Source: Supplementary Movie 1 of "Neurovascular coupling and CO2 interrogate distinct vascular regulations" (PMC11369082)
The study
The authors use two-photon imaging and functional ultrasound in the barrel cortex of sedated mice with chronic cranial windows. They ask whether CO2 contributes to neurovascular coupling, comparing vessel and cell responses to inhaled CO2 and to whisker stimulation.

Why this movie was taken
It illustrates how smooth muscle cell fluorescence is measured in a vessel wall that may move. A penetrating arteriole is seen in cross-section by two-photon microscopy. Red: Texas Red dextran in the blood, filling the lumen. Green: GCaMP6 in a smooth muscle cell around the vessel (calcium sensor, brighter when calcium rises, also sensitive to pH); the exact mouse line is not stated for this movie. The mouse inhales 20% CO2 from 10 to 20 s. Both panels show the same recording: left, without motion correction; right, after frames were realigned on the left side of the vessel wall. White outline: measurement region. White arrow (left panel): place to watch on the wall. Printed clock 00:00 to 00:59 s; 214 frames. Scale bar 5 µm.

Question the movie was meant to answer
Do the vessel and its smooth muscle cell change position, size or brightness around the CO2 inhalation, and how does the cell sit relative to the outlined region with and without realignment?

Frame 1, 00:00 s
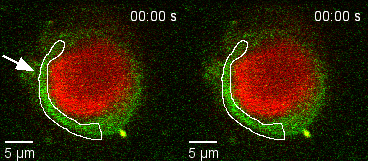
A penetrating arteriole carries blood from the cortical surface down into the barrel cortex, and its smooth muscle sets how much gets through. The muscle cells wrap around the endothelium. Calcium entering them drives actomyosin contraction and holds the vessel partly constricted, and when calcium falls they relax and the lumen widens. In other work, inhaled CO2 dilates brain arterioles, largely by acidifying the tissue around them and the muscle itself (PMC3442265), with potassium channel opening and nitric oxide among the proposed links to lower calcium. Here 20% CO2 will test that response. A fall in GCaMP6 could mean less calcium, acid quenching of the sensor, or muscle sliding out of the measurement region as the wall moves.

The vessel is now at baseline, 10 s before CO2. Dextran-filled plasma marks a nearly round lumen a little under 16 µm across, although its edge is soft. GCaMP6 in the muscle forms a crescent about 2 µm thick, strongest along the stretch of wall inside the outline and fainter elsewhere, probably because the optical section cuts the cell unevenly. Its visible signal fits resting tone but gives no absolute calcium level. The muscle fills the outline in both panels, so wall and region start aligned. The compact spot just outside the wall, bright in both channels, is probably autofluorescent perivascular material.

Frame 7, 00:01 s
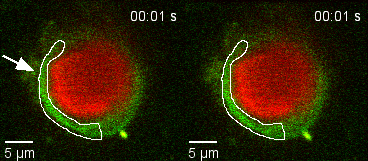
The arteriole holds its resting tone through this first second of baseline. Its lumen keeps the same width to within the blur of its edge, and the muscle crescent still fills the outline in both panels. The smooth muscle shows no calcium transient either: GCaMP6 stays strongest along the same stretch of wall, with no flash or wave passing around the cell. The smoother grain in both channels comes from less image noise, probably frame averaging, and should not be read as a calcium change.

Tone in such muscle is probably held by a steady balance of calcium entry and removal, which one second is too short to test. Slow vasomotion, which in other work cycles over roughly ten seconds, could still appear before the gas arrives. The far wall and the spot beside it shift by only a fraction of a micrometre, too little to separate a small pulsation from tissue jitter.

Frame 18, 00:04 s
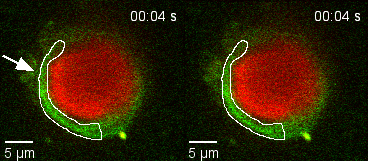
The arteriole still rests with about 6 s to go before CO2, but its lumen is not perfectly still. It keeps a width of about 15.7 µm for most of the interval, then starts to widen slightly near the end, to about 16.2 µm, mostly on the side away from the arrow. GCaMP6 inside the outline varies by no more than frame-to-frame flicker, so the measured stretch of muscle shows no clear calcium transient or wave, and the muscle keeps filling the outline in both panels.

About half a micrometre of widening without a gas stimulus could be the start of a spontaneous tone change, in muscle that happens to lie outside the measured stretch. In other work, calcium in cortical arteriole muscle moves inversely with diameter during vasomotion (PMC8294852). GCaMP6 along the far wall does look weaker as the lumen widens, but that wall is faint and plasma moves over it, so this is only a hint. A small focus shift could also broaden the soft far edge.

The spot beside the wall drifts by only about 0.2 µm. Wall and region remain aligned even without correction, so the signal inside the outline comes from the muscle itself and gives a usable reference for the CO2 response.

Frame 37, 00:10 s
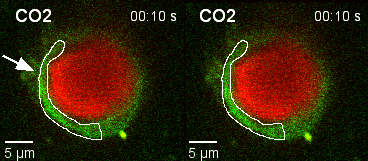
The arteriole makes a small spontaneous swing before any gas arrives. Its lumen widens to about 16.5 µm near 6 s and returns to about 16.1 µm by 9–10 s, with most of the movement on the side away from the arrow. GCaMP6 inside the outline stays level within flicker throughout, with no transient or travelling wave. The swing is probably slow vasomotion in muscle around the rest of the ring, although a brief focus shift could produce part of it, since the far edge is soft. Either way, lumen changes of about half a micrometre occur here without CO2 and set the scale against which a response must be judged.

The lack of a response as the gas label appears is expected: inhaled CO2 must first enter blood in the lungs, travel to the brain, diffuse across the vessel wall and form acid there before muscle can relax. That delay is probably seconds.

The muscle still fills the outline in both panels. In the realigned panel the spot beside the wall sits about 0.1–0.2 µm off its earlier place, while in the uncorrected panel it barely moves, so this shift probably comes from the realignment and is too small to call wall movement.

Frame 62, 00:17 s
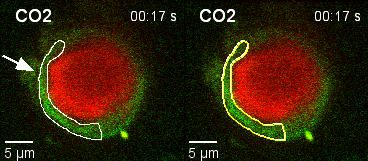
The smooth muscle starts to respond to CO2. Its GCaMP6 signal falls by about 9% between 12 and 14 s, stays level until about 16 s, and begins to fall again at about 17 s. The muscle still fills the outline in both panels and both give the same loss, so sliding out of the region does not explain it. The spot beside the wall and the plasma keep their brightness, which argues against a general loss of light, although a small focus shift could still dim the thin muscle.

Falling calcium would weaken actomyosin and prepare the vessel to dilate. CO2 also crosses membranes readily and forms acid inside cells, which would quench GCaMP6 without any calcium change, because the sensor responds to pH near its physiological value (PMC8660884). In a companion recording from the same study, a pH-sensitive dye inside an arteriole brightens within 2–3 s of CO2 onset, so acid can arrive as early as this dimming. This movie cannot separate the two, and both may contribute.

The lumen has not clearly widened and remains about 16.1–16.2 µm across. The spot sits about 0.2 µm farther out, within earlier drift. Dimming before dilation fits relaxation lagging behind calcium, but also fits early acidification.

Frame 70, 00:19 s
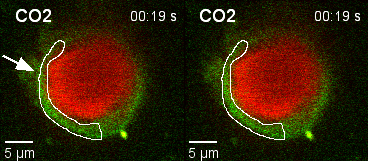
The arteriole is now dilating while its muscle signal keeps falling. The lumen begins to widen at about 17.5–18 s and reaches about 16.8 µm, beyond the small swing seen before CO2. GCaMP6 inside the outline drops a further several percent, to about 15% below baseline, equally in both panels.

Widening that starts about 5 s after the first dimming would fit calcium falling first and the wall yielding to blood pressure later. That delay is long for the contractile machinery alone: in other work, directly activated cortical arterioles begin to constrict within about 0.3 s (PMC9481242), although relaxation may be slower. Early acid quenching of GCaMP6, or calcium that first falls too little to release the wall, could account for the gap.

Plasma moves outward most strongly at the arrowed wall, by nearly 1 µm in the uncorrected panel and about half as much with that wall realigned. It therefore begins to overlap the outline's inner edge in both panels. The muscle in the uncorrected panel has shifted outward by about 0.2 µm there but still lies largely within the outline, and the spot stays bright, so the dimmer signal still comes mainly from the muscle itself.

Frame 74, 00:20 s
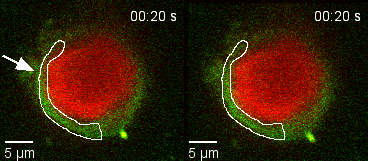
The arteriole keeps dilating as CO2 inhalation ends, reaching about 17.1 µm. The muscle signal also keeps falling: GCaMP6 inside the outline drops from about 15% to just over 20% below baseline within about a second, in both panels. The end of inhalation does not stop the response at once, because CO2 must still wash out of lungs, blood and tissue.

The arrowed wall moves outward in the uncorrected panel. The muscle's brightest line there has shifted by about half a micrometre since baseline and now lies on the outline's outer edge, while plasma enters from the lumen side, so the fixed region no longer follows the cell at that place. In the realigned panel, where that wall is held in place, the spot on the far side moves about 0.5 µm away over successive frames, yet it barely moves in the uncorrected panel. The two sides are separating, although registration error could add to so small a shift.

Muscle along the rest of the crescent dims as well, and its peak brightness falls by about a quarter even when the wall is followed as it moves. Misplacement therefore does not produce the loss. Lower calcium in relaxing muscle, acid quenching and thinning of the stretched cell all remain possible.

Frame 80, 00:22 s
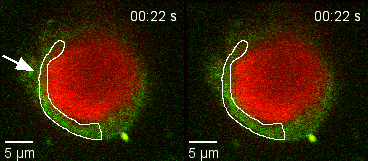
The arteriole continues to dilate, to about 17.4–17.5 µm, even though CO2 inhalation has just ended. The spot beside the wall moves outward in both panels, so realignment alone cannot explain it, and the plasma edge advances along the far wall as well. The opening now involves both sides of the vessel.

Continued widening fits CO2 and acid lingering in blood and tissue, together with muscle that lengthens slowly under blood pressure once its cross-bridges detach. GCaMP6 reaches its lowest level, nearly a quarter below baseline, at about 21 s and then levels off, while the diameter is still growing. That order fits relaxation following an earlier calcium fall, but acid quenching could still account for part of the dimming.

At the arrow, the muscle in the uncorrected panel stays on the outline's outer edge with plasma behind it. Realignment puts the muscle back inside the outline, although some plasma overlaps there too because the wall between lumen and outline has thinned. The signal in the two panels differs by only about 2–3%, so the misplacement adds little to the measured fall.

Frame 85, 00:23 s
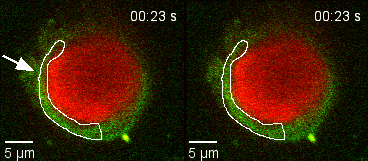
The arteriole is still opening slowly about 3 s after CO2 ended, and its lumen approaches about 17.7 µm, roughly 10% wider than just before the gas. The spot beside the wall moves outward by 0.2–0.3 µm in the uncorrected panel but not in the realigned one, so that part is probably whole-vessel drift.

The muscle signal has already turned. GCaMP6 inside the outline climbs from about 21% to about 16% below baseline in the realigned panel, and it rises along the rest of the crescent as well. Calcium may be starting to return, or acid to clear from the sensor, while the lumen still widens. The diameter would lag in either case, because the wall keeps yielding to blood pressure until enough cross-bridges reattach.

At the arrow, the uncorrected muscle still sits about 0.3 µm outward of its resting place, near the outline's outer edge, and plasma overlaps the inner edge. The vessel has also drifted so that the lower muscle lies slightly farther out. Realignment keeps the cell inside the outline, with less plasma overlap.

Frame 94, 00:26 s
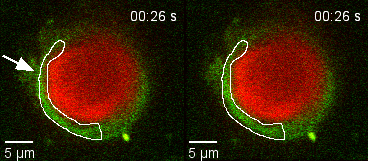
The arteriole reaches its widest point at about 24 s, near 17.7 µm, and has begun to narrow by 26 s, to about 17.4 µm. Its maximum therefore comes about 4 s after inhalation ended, and about 3 s after the muscle signal was lowest. The spot beside the wall shifts by only 0.1–0.3 µm, partly along the wall.

GCaMP6 inside the outline recovers by about half, to roughly 11% below baseline near 25 s in the realigned panel, then dips slightly. The rise appears along several stretches of the crescent and in both panels, so it is more than flicker. It would fit calcium returning or acid clearing from the sensor as CO2 washes out. Either could precede regained tone, because new cross-bridges take time to build force and pull the wall inward.

The uncorrected muscle beside the arrow remains displaced outward with plasma at the outline's inner edge, whereas the realigned region stays on the cell with less overlap. Both nevertheless report the same time course.

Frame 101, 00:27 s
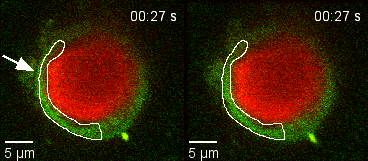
The arteriole narrows only slightly over this interval, to about 17.2 µm, and remains well above its resting width about 7 s after CO2 ended. The spot beside the wall shifts about 0.2 µm inward in the uncorrected panel but outward in the realigned one, so its movement reflects drift or registration error.

The muscle's recovery pauses. GCaMP6 inside the outline dips to about 14–15% below baseline near 27 s and then regains its earlier level of about 11% below, in both panels. This could be a brief interruption in calcium refilling, a residual pulse of acid, or a small focus change, and the movie does not tell them apart. A lumen that hardly changes during the pause suggests that cross-bridge force has not yet grown enough to overcome blood pressure.

In the uncorrected panel the muscle at the arrow is still displaced outward by about 0.4 µm, with plasma close behind it. Realignment keeps the cell within the outline.

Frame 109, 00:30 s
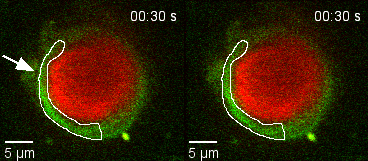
The smooth muscle is regaining its signal quickly about 10 s after CO2 ended. GCaMP6 inside the outline rises from about 11% to about 5% below baseline over successive frames, in both panels and along much of the crescent. Plasma does not brighten with it and dims slightly, which argues against a general gain in light.

The arteriole also narrows, to about 16.9 µm. With the near wall held in place by realignment, the spot on the far side moves about 0.3 µm inward, whereas in the uncorrected panel it shifts slightly outward. Plasma at the arrowed wall also draws back from the outline there, so the two sides are approaching each other.

Calcium re-entering the muscle would rebuild cross-bridge force. Acid clearing as CO2 washes out would also brighten the sensor, and less plasma overlap could add a little in the uncorrected region. Brightening in the realigned region, and along muscle followed as it moves, points to the cell itself.

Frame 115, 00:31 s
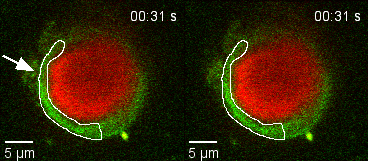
The arteriole is now narrowing quickly, from about 16.9 to 16.4 µm, about 11 s after CO2 ended, as its smooth muscle regains tone. The spot beside the far wall moves inward in both panels, by about 0.2 µm uncorrected and 0.3–0.4 µm with the near wall held in place, so realignment alone cannot explain it. The dextran-filled lumen draws back most along the far wall, and the muscle there moves inward with it.

GCaMP6 completes its recovery at the same time. The signal inside the outline climbs by nearly a tenth in both panels and slightly exceeds its pre-CO2 level by about 32 s, and muscle beyond the end of the outline brightens as well. Calcium re-entry and acid clearing could each do this, and shortened muscle could also pack more sensor into the same optical section. Signal rising together with narrowing favours real calcium recovery but does not exclude the pH effect. The small excess could be a calcium rebound in muscle that is reloading its contractile force.

In the uncorrected panel the arrowed muscle has returned inside the outline, and plasma has drawn back from it.

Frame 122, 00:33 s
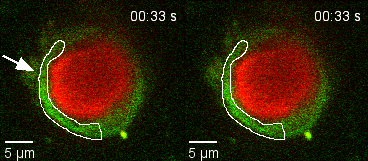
The arteriole keeps constricting about 13 s after CO2 ended and returns to its resting width of about 16 µm. The spot outside the far wall moves inward again by about 0.3 µm, by a similar amount in both panels and progressively over successive frames. Dextran-filled plasma also draws back from the far wall, and the muscle there follows it inward, as expected when the whole ring of muscle shortens.

GCaMP6 inside the outline peaks near 32 s and then falls back by about 7%, to slightly below its resting level, in both panels. A brief excess followed by a fall while the vessel still narrows would fit a calcium rebound that has already driven cross-bridge attachment, with shortening following slowly. This mirrors the lag seen during dilation. A transient pH rebound after CO2 could produce the same peak, so the two remain inseparable.

The measured muscle lies within the outline in both panels. The wall moves mostly on the unmeasured far side.

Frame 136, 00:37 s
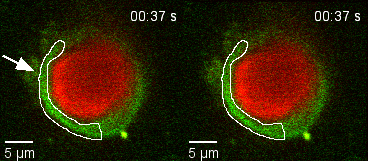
The arteriole finishes its return over this interval, narrowing gradually from about 16.0 to 15.7 µm about 17 s after CO2 ended. Most of the change comes before 36 s. With the near wall held in place, the spot on the far side also moves inward by 0.2–0.3 µm in the last seconds, while it stays nearly still in the uncorrected panel. There, the muscle at the arrow instead moves back inward, to about 0.2 µm inside its resting place, and plasma withdraws from the outline.

GCaMP6 inside the outline edges up again from slightly below its resting level to about that level, most clearly in the realigned panel, while plasma does not brighten. Calcium settling at its resting balance, the last acid clearing from the sensor, and thickening of the shortened cell could each contribute. Resting signal with a fully narrowed lumen suggests that the muscle has regained its tone.

The muscle still fills most of the outline in both panels, so the brightening is not produced by the region catching a different structure.

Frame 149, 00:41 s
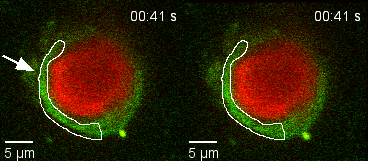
The arteriole holds its regained tone about 21 s after CO2 ended, with a lumen of about 15.6–15.7 µm and no net narrowing, while the vessel shifts as a whole. The spot by the far wall moves about 0.4 µm in the uncorrected panel, gradually from about 38 s, but only 0.1–0.2 µm with the near wall held in place, so most of the step is shared drift.

GCaMP6 along the measured crescent slips back, falling by about 5% in the realigned panel and slightly more in the uncorrected one. The loss is clearest along the brightest stretch, while muscle farther round the wall keeps its level. Slightly lower calcium there should favour widening, yet the lumen does not follow. The spot has also dimmed by several percent since baseline, so bleaching or a small focus shift may explain part of it.

In the uncorrected panel the lower muscle lifts off the outline's outer edge, so the region begins to include dark tissue that falsely lowers its signal. Realignment keeps the muscle better centred, and the two panels start to differ.

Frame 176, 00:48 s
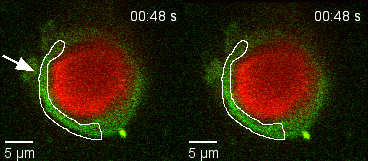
The arteriole makes a second small swing about 24 s after CO2 ended. Its lumen widens from about 15.6 to nearly 16 µm near 44–45 s and returns to about 15.6 µm by 48 s, in both panels and mostly on the side away from the arrow. The swing resembles the one before CO2 in place, though it is smaller. It is probably slow vasomotion resuming once tone has returned, although a brief focus shift could mimic it. The drawing back of plasma toward the end of the interval is therefore the closing half of this swing, not a further CO2 constriction.

GCaMP6 inside the outline stays roughly level at about 6% below baseline in the realigned panel, with no clear transient or wave. If muscle calcium drives the swing, the change probably lies in parts of the ring outside the measured stretch.

The uncorrected signal runs a few percent lower, because the lower muscle has moved off the outline's outer edge. Plasma no longer presses on the inner edge in either panel, so plasma overlap is not distorting this reading.

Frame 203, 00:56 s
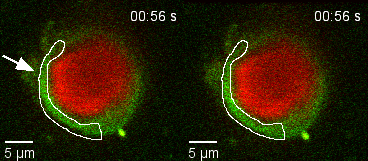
The arteriole holds its regained tone about 36 s after CO2 ended. Its lumen settles to about 15.4 µm by 50 s and stays there to within about 0.1 µm. That is roughly 0.7 µm narrower than just before CO2 but only about 0.2 µm narrower than in the first seconds of the movie, so a small overshoot is possible and not secure. The spot outside the far wall moves about 0.2 µm in both panels, which is within earlier drift.

GCaMP6 along the crescent fluctuates by several percent around a level about 6% below baseline in the realigned panel, with no clear trend or travelling wave. Steady width suggests that contractile force again balances blood pressure. The slightly low signal does not fit a calcium-driven overshoot in this stretch of muscle, although bleaching or a focus shift could hide one.

In the uncorrected panel the lower muscle has pulled away from the outline's outer edge, so the region includes a strip of dark tissue and reads several percent lower still. Realignment keeps the region on muscle, although it cannot separate calcium from pH.

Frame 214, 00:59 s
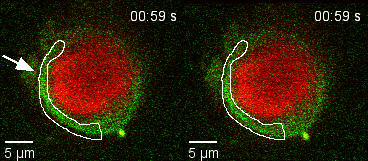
The arteriole ends the recording holding its regained tone, about 39 s after CO2 ended. Over these three seconds the lumen keeps its width of about 15.4–15.5 µm and the spot outside the far wall stays put in both panels.

GCaMP6 along the crescent slips by about 6–7% from 57 s, in both panels. The decline begins before the coarser grain at the very end, which reflects less frame averaging, so the grain alone does not cause it. The lumen does not widen with it. A small calcium fall too late to show its mechanical effect, or a slight focus change, could explain it, and the record stops too soon to tell.

Across the movie, the muscle dimmed before the lumen widened and began to brighten before it narrowed. That order fits calcium leading slow mechanics, but acid acting on the sensor could contribute in both directions.

The uncorrected region still includes a dark strip outside the lower muscle and reads up to about a tenth lower than the realigned one. Realignment therefore removes a false loss of signal, not the pH ambiguity.

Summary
Smooth muscle around a penetrating arteriole sets blood flow into the cortex: calcium drives actomyosin contraction, and its fall lets blood pressure widen the lumen. Before CO2 the measured muscle held a level signal around a lumen of about 16 µm, with one small spontaneous widening near 6 s. GCaMP6 fell by about 9% at 12–14 s, fell further from 17 s and was lowest, nearly a quarter below baseline, at about 21 s. The lumen began to widen at about 17.5–18 s and peaked at about 17.7 µm at 24 s, some 10% above its pre-CO2 width and about 4 s after inhalation ended. GCaMP6 recovered from about 22 s, slightly exceeded baseline near 32 s and later settled about 6% below it in the realigned panel. The lumen narrowed from about 25 s to its resting width by 34 s, swung briefly wider near 45 s, and ended at about 15.4 µm. Signal changes led diameter changes by about 3–5 s, which fits calcium leading relaxation. GCaMP6 is also quenched by acid, so a pH contribution cannot be excluded.

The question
Yes, all three change. Size: the lumen widens by about 1.6 µm (18–24 s), then returns. Brightness: GCaMP6 falls by nearly a quarter (21 s) and fully recovers (32 s). Position: without realignment the arrowed muscle moves about half a micrometre outward, onto the outline's outer edge, with plasma entering behind it (20–28 s); later the lower muscle lifts off the outer edge, bringing in dark tissue (41–59 s). Realignment keeps the cell in the outline, although some plasma still overlaps at peak dilation. The main dip is almost the same with and without realignment, within 2–3%, and muscle followed as it moves also dims by about a quarter, so motion does not cause it. Late in the movie the uncorrected signal reads up to about a tenth too low. Soft edges, possible focus shift or bleaching and pH sensitivity remain unresolved, in one vessel.

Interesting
1. Dimming precedes widening by about 5 s. Directly activated cortical arterioles begin to constrict within about 0.3 s (PMC9481242), so contractile lag alone may not explain the gap, although relaxation can be slower. A pH-sensitive dye in a companion recording brightens within 2–3 s of CO2 onset, so early acidification of the sensor is a serious alternative. The order is fairly certain, the cause is not. Test: repeat with a pH sensor and a calcium-insensitive fluorescent protein in the same muscle, at several CO2 doses.

2. The lumen swings wider near 6 s and 45 s with no matching change in the measured muscle, and ends slightly narrower than just before CO2. Vasomotion in other parts of the ring, a mild overshoot or focus drift could explain this. Confidence is low. Test: record z-stacks for several minutes, with and without CO2, with blood pressure and end-tidal CO2.

3. In the uncorrected panel the arrowed wall moves outward first, at 18–21 s, and most of the far wall's movement follows at 21–24 s. The ring may relax unevenly, or the whole vessel may shift while it dilates. Confidence is low to moderate. Test: track the full wall in three dimensions against labelled tissue landmarks across many vessels.

